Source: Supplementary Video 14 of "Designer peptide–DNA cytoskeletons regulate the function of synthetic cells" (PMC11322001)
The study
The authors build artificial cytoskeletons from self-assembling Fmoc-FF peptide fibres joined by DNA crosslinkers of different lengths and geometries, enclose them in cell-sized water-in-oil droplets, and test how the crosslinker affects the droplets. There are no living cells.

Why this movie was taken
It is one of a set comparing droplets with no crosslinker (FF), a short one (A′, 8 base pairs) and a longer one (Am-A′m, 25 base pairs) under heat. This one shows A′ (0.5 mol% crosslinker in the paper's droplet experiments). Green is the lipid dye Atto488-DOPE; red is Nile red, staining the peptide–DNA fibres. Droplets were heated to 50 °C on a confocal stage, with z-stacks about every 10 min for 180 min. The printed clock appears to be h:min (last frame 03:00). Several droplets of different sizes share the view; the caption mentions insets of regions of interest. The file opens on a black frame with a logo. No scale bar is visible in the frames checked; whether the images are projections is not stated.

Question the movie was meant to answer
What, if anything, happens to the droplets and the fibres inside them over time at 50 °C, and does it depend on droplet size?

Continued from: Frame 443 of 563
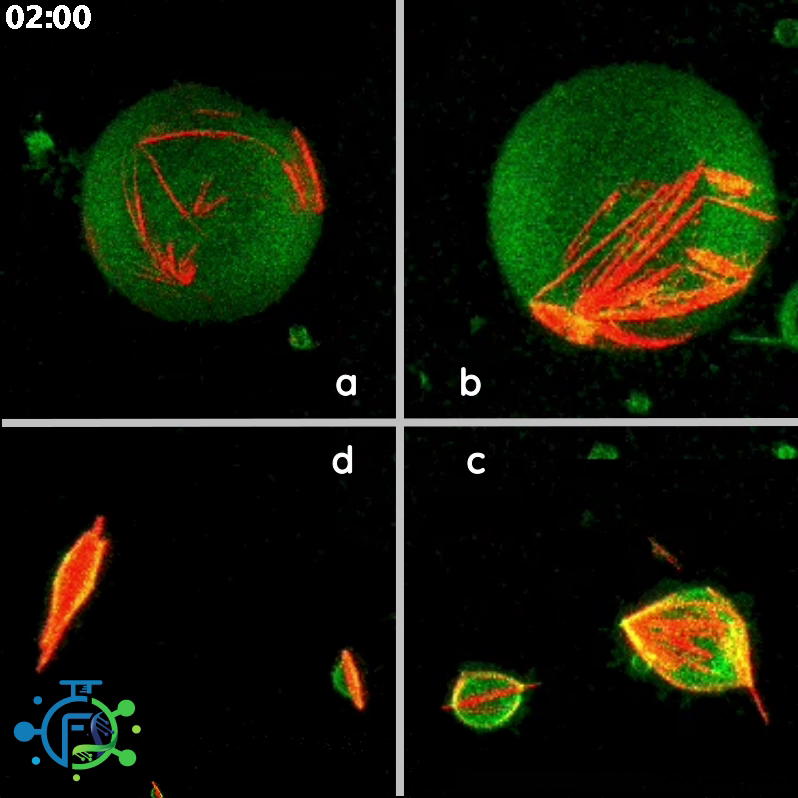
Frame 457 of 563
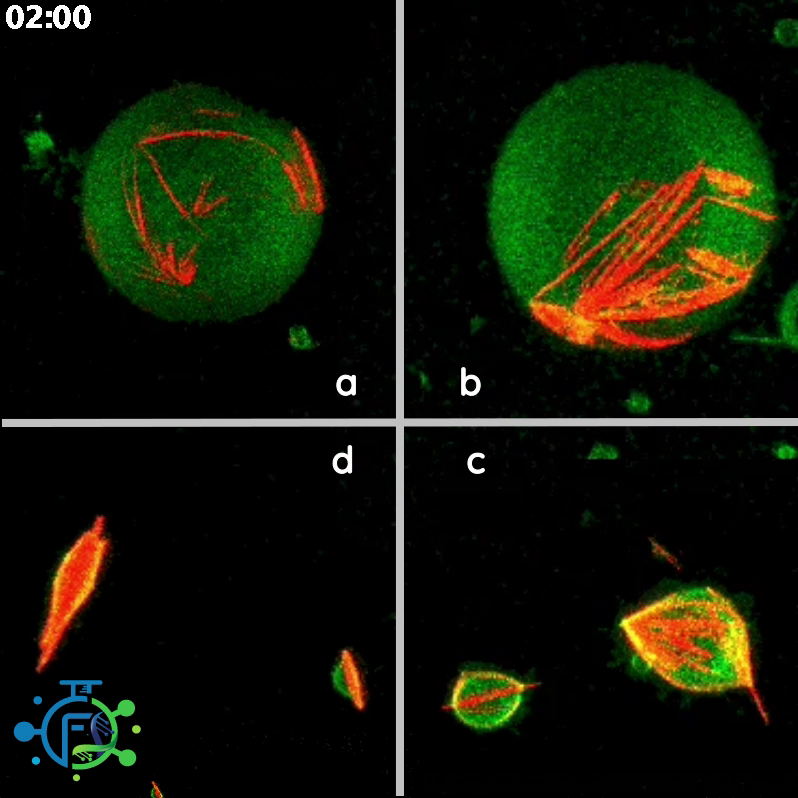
The droplets and fibres do not change here, because the clock stays at 02:00 and one z-stack is being held. The pause therefore says nothing about whether water loss or reshaping along the bundles continues.

The held view does suggest what limits deformation at this stage. In d, the spindle's Atto488-DOPE boundary lies tight against its bundle, while the small neighbour still has a rounded, fibre-free pocket on one side. Some water probably remains there, so my suggestion that little is left applies only to the spindle. In b, straight bundles meet at sharp angles, and one reaches the boundary without visibly protruding. Those junctions could be crosslinks, shared growth points or simple overlaps in view, but with room to spare the network seems able to fit without piercing the boundary.

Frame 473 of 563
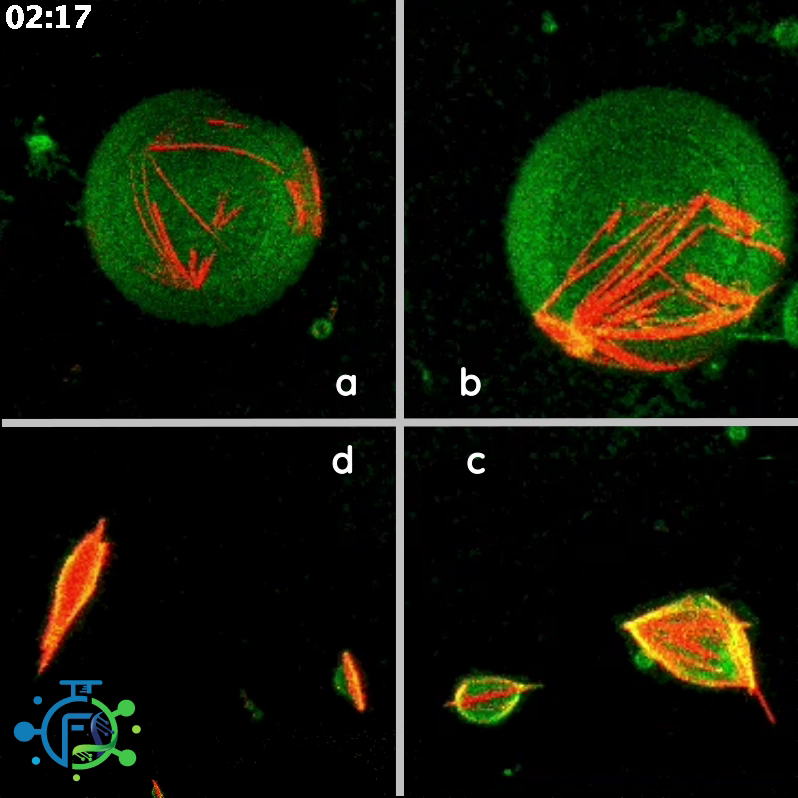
The Atto488-DOPE boundary in c is now being pulled taut over the fibre frame, as continued water loss leaves less volume to round it out. The larger droplet loses about a tenth of its height but keeps its length, and its curved sides straighten into a kite shape, with a small extra corner on the side nearest the emerging fibre. The smaller droplet loses about a fifth of its height and becomes eye-shaped. Its boundary now tapers into the rod at one exit, where lipid still runs out along the protruding tip. The rod stays with this droplet while the loose fibre nearby has moved off and almost faded from view, which further favours threading.

The spindle in d barely changes. Droplets a and b keep their diameters; b shifts bodily with its network, which now turns forward again by roughly 5–10°. The flattened stretch that a has had between two bundles near its rim deepens from 02:08 into a shallow dent, possibly a local deformation or incomplete projection.

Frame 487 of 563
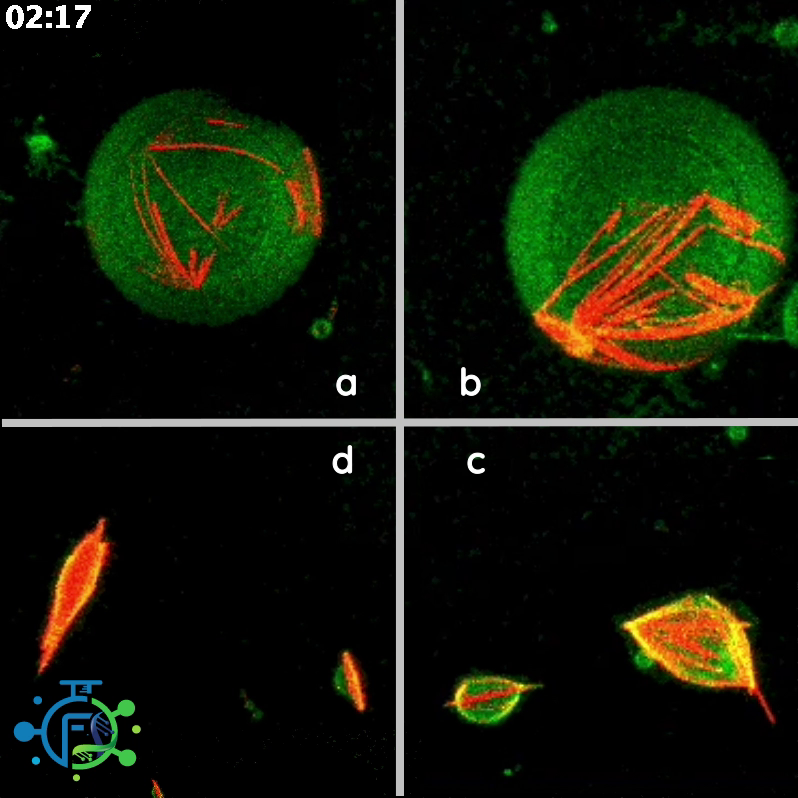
The droplets and fibres do not change, because the clock stays at 02:17 and one z-stack is being held. The pause therefore says nothing about whether water loss or reshaping continues, or whether the shallow dent in a lasts.

The held view does bear on a second way that shrinkage could favour the fibres: if the shrunken droplets kept all their lipid, it would crowd at a smaller interface, which could lower the tension and let the same bundles hold sharper corners. In both droplets in c, Atto488-DOPE does mark a bright, sharp boundary, while a and b show only diffuse lipid signal. But the rim of the larger droplet in c is about as bright as at 00:59, although its outline is more than a third smaller in area, and the rim of the smaller one is only about 15% brighter after losing half its outline. Some lipid has therefore probably left the interface, or the signal is too near saturation to report crowding. The contrast with a and b may reflect lipid held along rim bundles or different display settings, so crowding has little support here.

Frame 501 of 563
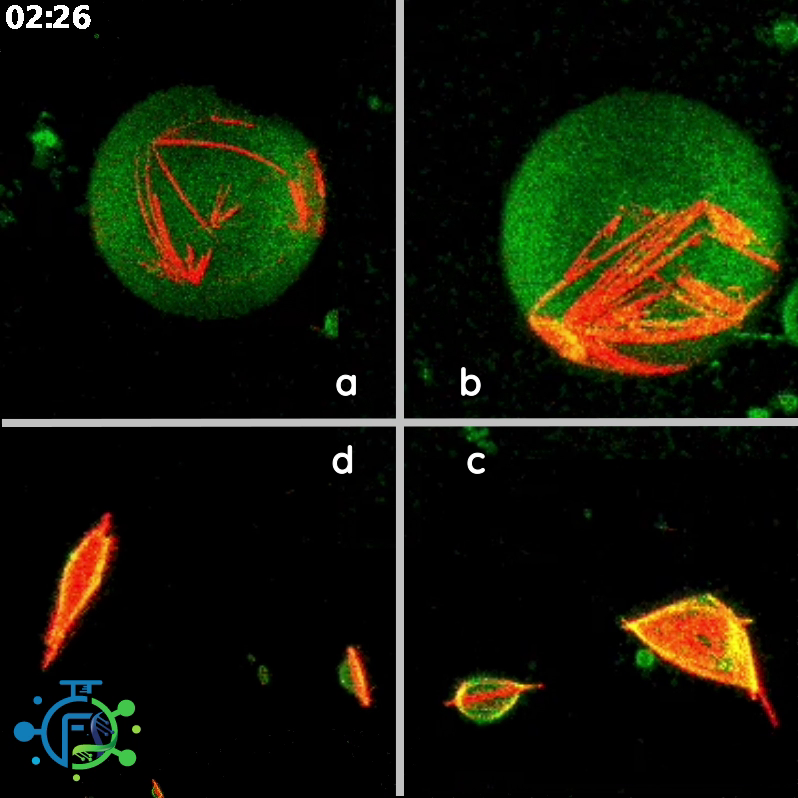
The droplets in c keep shrinking onto their fibre frames at much the same pace, while the spindle in d has settled. In c, the kite-shaped droplet keeps its length and pointed poles, but its outline loses about 5% in area and its lower side, opposite the extra corner, straightens slightly. The small droplet loses nearly a tenth of its outline around an unmoved rod. In d, the spindle keeps its length and width, probably because its boundary already lies against the bundle, and its neighbour still has a fibre-free pocket, so water has not been exhausted everywhere.

Nile red brightens by roughly 15–30% at once in a, b and both droplets in c, filling gaps in the kite's fibre layer and making bundles in b look thicker. Droplets a and b have not shrunk, so compaction by water loss cannot explain it all. A simultaneous rise everywhere points to changed detection or wider dye uptake rather than fibre growth.

Droplets a and b keep their diameters and b's network barely turns. The dent in a persists through its small shift, making a passing imaging gap less likely.

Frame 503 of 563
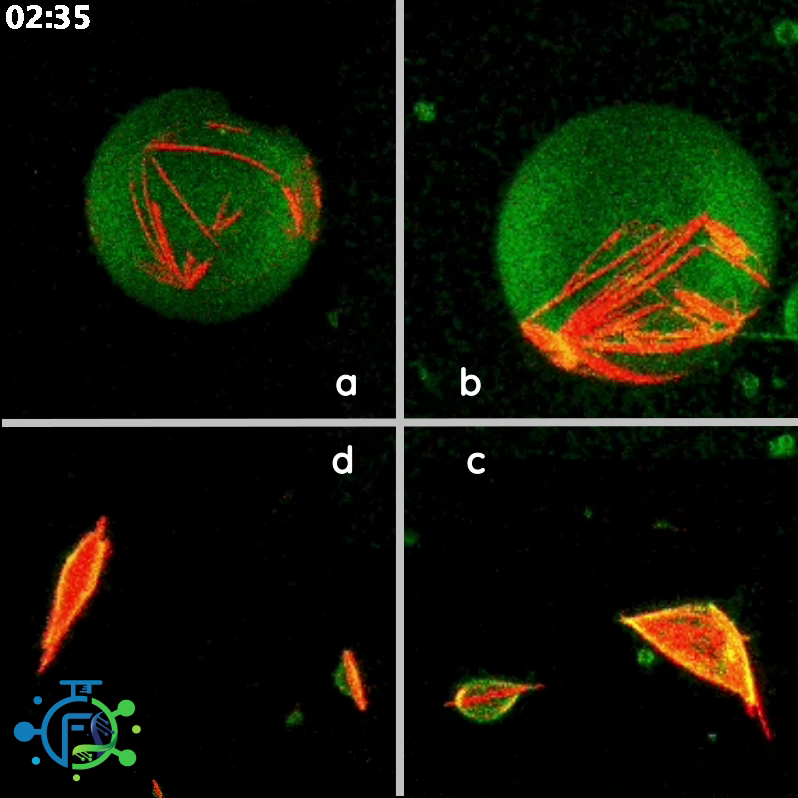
The larger, fibre-rich droplet in c is still collapsing onto its fibre frame. By 02:35 its outline has lost roughly another 5–10% in area, mostly across its long axis, while the distance between its poles barely changes. Its upper and lower sides lose their outward bow, so the kite is becoming triangular, with a sharper pole. Continued water loss probably leaves the Atto488-DOPE boundary stretched almost straight between fibre-supported corners, although a slight tilt could exaggerate the narrowing. The smaller droplet in c also loses nearly a tenth of its height around its rod, while the spindle in d barely changes.

Nile red falls back close to its 02:17 level in a and b, and bundles there look thinner and better separated again. The brightening at 02:26 was therefore more likely changed detection than fibre growth or lasting dye uptake; in the kite, where the signal stays high, compaction probably adds to it. Droplet b shifts with its network, which turns only a few degrees, and keeps its diameter. So does a, whose dent persists and looks slightly deeper, possibly through local reshaping or incomplete projection.

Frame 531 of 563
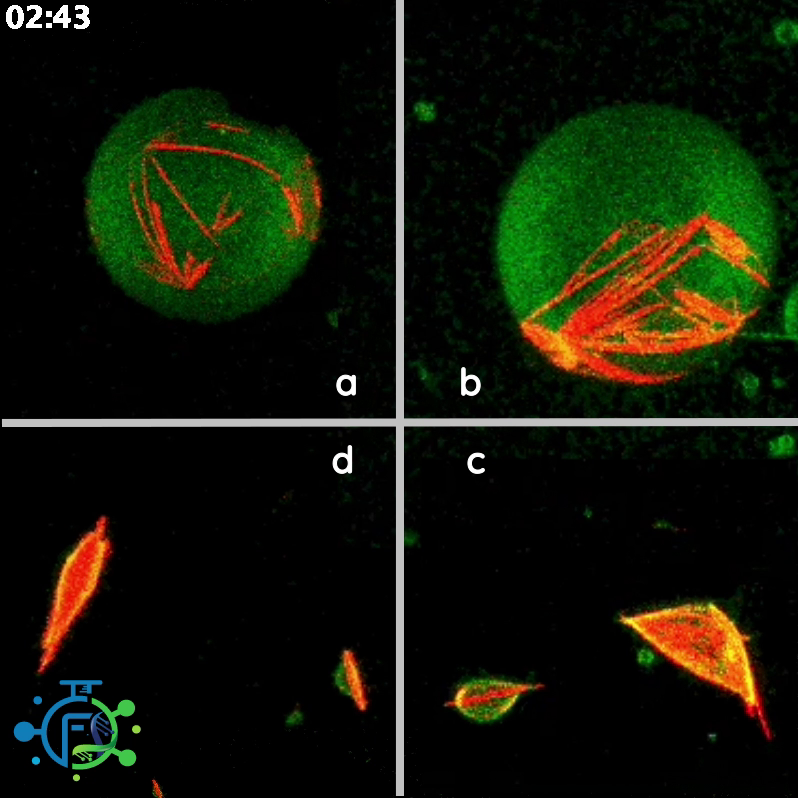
The droplets and fibres show no change, but this cannot be read as eight minutes of stability at 50 °C. The clock moves from 02:35 to 02:43 while every Nile red bundle and Atto488-DOPE edge stays in place, and even the grainy background looks the same. Drifting droplets and fresh detector noise would almost certainly differ in a new z-stack, so the same stack is probably being shown under two times.

The interval therefore says nothing about whether water loss has stopped, whether the triangular droplet in c has reached a limit set by its fibre frame, or whether b's network has finished turning. It also loosens the timing in my last note: the narrowing of that droplet is real between the stacks shown, but it could have happened by 02:35 or as late as 02:43, so its rate is less certain.

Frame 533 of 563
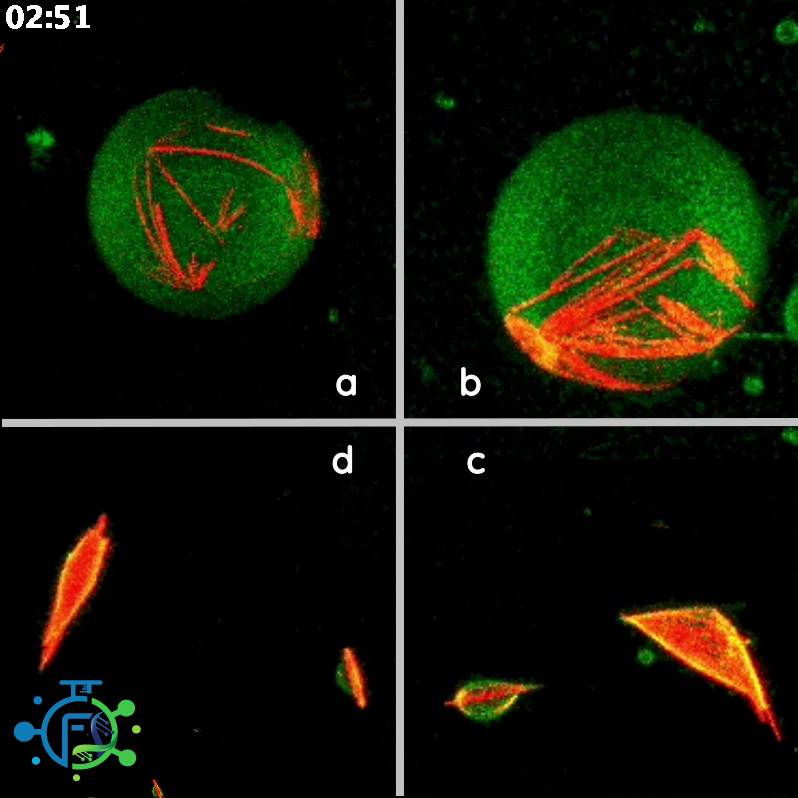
The larger droplet in c is still flattening as its fibre frame opens, so its collapse had not reached a limit. It narrows by roughly another tenth from its upper corner to its lower side, while the corner widens and the emerging fibre swings outward, setting the two poles about 5% farther apart. The two sides meeting at that corner keep nearly the same length, so the bundles probably pivot there rather than stretch as volume is lost; tilt could mimic part of this. Because the 02:43 view was probably a repeat, this change may have taken up to 16 minutes.

The smaller droplet's boundary draws slightly closer to its rod, while the spindle in d holds its shape. Droplets a and b keep their diameters, and a's dent persists. Droplet b shifts and its network turns roughly 5–10° as a unit. The Atto488-DOPE process beside b does not follow, so it probably belongs to the neighbouring droplet and is not firmly attached to b.

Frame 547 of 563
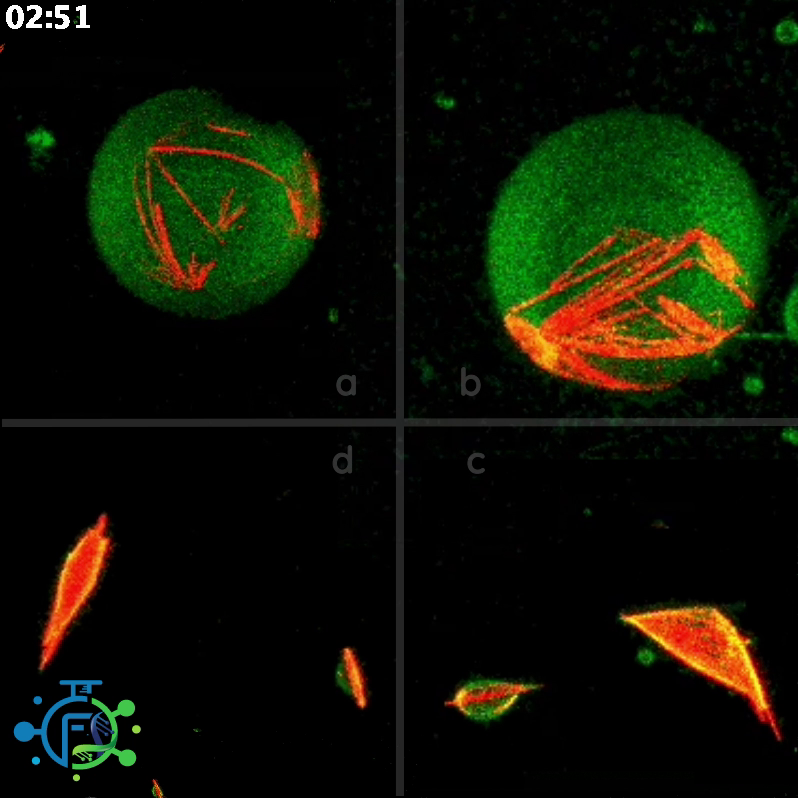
The droplets and fibres do not change here, because the clock stays at 02:51 and one z-stack is held while the region labels fade. The pause therefore says nothing about whether the larger droplet in c is still flattening.

The held view does offer a useful internal comparison. Several small bodies beside b and the kite-shaped droplet carry Atto488-DOPE but no clear Nile red bundles, and they look round. The one beside the kite has narrowed from about 2.6 to about 1.5 µm since 00:38 without becoming pointed, as expected of a water droplet that loses volume with no bundle to brace its boundary. Shrinkage and small size alone therefore need not produce points and flat sides; a droplet probably also needs bundles long enough to resist. A lipid particle remains possible, but a shrinking ring of lipid signal makes it less likely.

The crosslinker's role stays limited. An 8-base-pair duplex has probably weakened or melted at 50 °C, since even 10-base duplexes can melt near 46 °C (PMC6468326), so peptide stacking may supply most of the bundles' stiffness. The study's companion movie without crosslinker fits this, as bundles there also persist and push droplets out of shape at 50 °C.

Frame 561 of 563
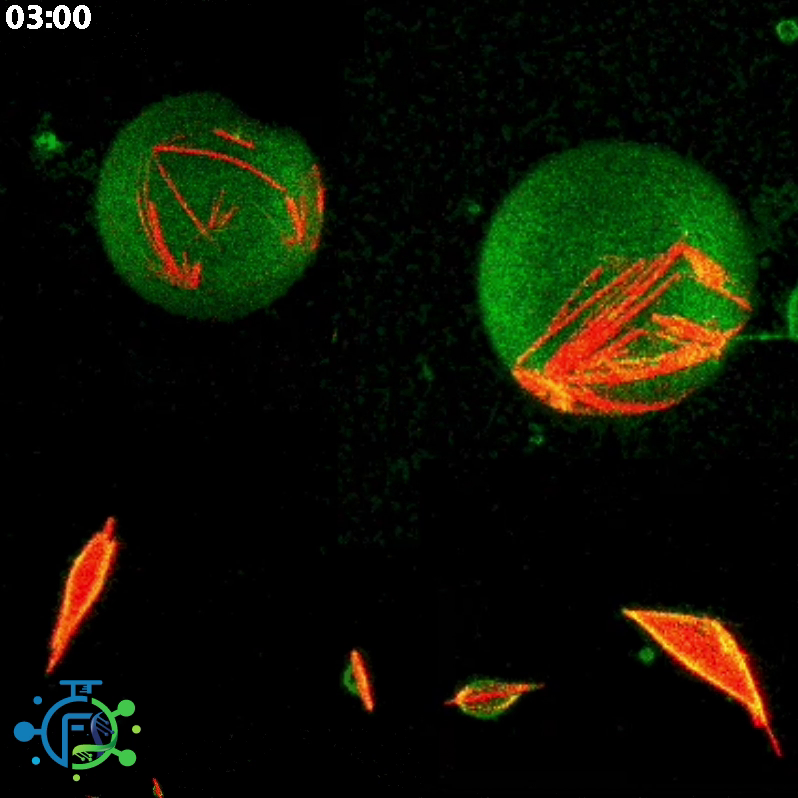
The fibre frame in the larger droplet of c is still opening at three hours, so this droplet ends the movie without settling. Its upper corner sinks about a tenth closer to the line between the poles, which move roughly 5% apart, while the sides meeting there keep nearly the same length. This again fits bundles pivoting as water leaves, though tilt could contribute. The smaller droplet in c also loses about a tenth of its height around its rod and has not settled either; only the spindle in d holds its shape.

Droplet b keeps its diameter to within about 2%, and its network swings back by 10–15°, against its last turn. Its shift and turn share a pivot near the Atto488-DOPE process, so my claim that the process is not firmly attached to b is less secure; it may be a tether. Repeated reversals suggest passive drift of the whole network rather than a driven rotation.

Over 180 minutes, large droplets stay nearly round, though a's dent persists, while small droplets holding long bundles become pointed. Nile red bundles survive throughout, but this movie alone cannot credit A′ or heat for the deformation.

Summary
Stiff peptide–DNA bundles inside soft, shrinking water droplets increasingly set the droplets' shape over three hours at 50 °C. Interfacial tension favours a sphere, but probable water loss leaves too little volume to round the Atto488-DOPE boundary over bundles that do not shorten.

At 00:00 fibres were already assembled and a few small droplets already deformed. The fibre-packed droplet in d lost width from 00:15 onward at constant length, becoming lemon-shaped by 00:47 and a spindle by 01:18. In c, the larger droplet formed a corner by 01:18, a teardrop by 01:43, a kite by 02:17 and a blade-like shape by 03:00, while a rod crossed its smaller neighbour from 01:43; both were still shrinking at the end.

Large droplets a and b stayed nearly round, apart from a's dent, which deepened from about 02:08. Between 00:59 and 03:00, a narrowed by about 6% and b by 2–4%, although each step looked unchanged. From about 00:47, b's network moved largely as a unit, first one way and then back and forth, probably by passive drift. Nile red bundles survived throughout.

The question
The movie answers partly. Fibres persist at 50 °C while small droplets holding long bundles shrink, become pointed and are apparently pierced; large droplets shrink proportionally less and stay nearly round (frames 353, 427, 501 and 561). Bundle length and fibre load relative to diameter probably matter more than size itself: a tiny body without clear bundles shrank but stayed round. Similarly, stiff fascin–actin bundles turn vesicles under 16 µm into spindles, while larger ones mostly hold networks (PMC7680900).

The companion movies limit what A′ can be credited with. Droplets with no crosslinker also shrink, sharpen and grow protrusions, including one about 30 µm wide, so A′ is not required and large size is not always protective. Droplets with the 25-base-pair crosslinker stay round and lose at most about 4% of their diameter, even at 11 µm, so 50 °C alone does not deform every droplet. Because those droplets also barely shrink, the crosslinker's effect cannot be separated from water loss. Few droplets are shown, volumes are inferred from probable projections, none is unheated, and the 02:43 view repeats 02:35.

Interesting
1. The kite-shaped droplet's poles ended roughly 25% farther apart than its mean diameter at 00:59. Deflation alone need not lengthen a droplet, so bundles may pivot at joints or release stored bending. The elongation is fairly clear, the mechanism uncertain. Three-dimensional reconstruction with sparsely labelled fibres could separate pivoting from tilt; osmotic shrinkage without heating would test whether volume loss suffices.

2. Protruding fibres differ in their lipid. The rod in c's smaller droplet carried Atto488-DOPE on its protruding tips from its first appearance, while the thin fibre leaving the larger droplet carried little, and that faded. Lipid may wet thick bundles and seal the exit but drain from thin ones. Threading is likely, wetting only plausible. Fast two-channel z-stacks and lipid photobleaching at the exit could test it.

3. Shrinkage was uneven. Equal water loss per unit of surface would take the same amount off every round droplet's diameter, and a, b and the tiny body each lost roughly 0.7–1.4 µm. The outlines of both droplets in c shrank by the equivalent of about 4 µm. Bundles through the boundary may speed water loss, or reshaping may make the outline a poor measure of volume. I am unsure; a water-soluble volume dye, comparing pierced and intact droplets of one size, would tell.

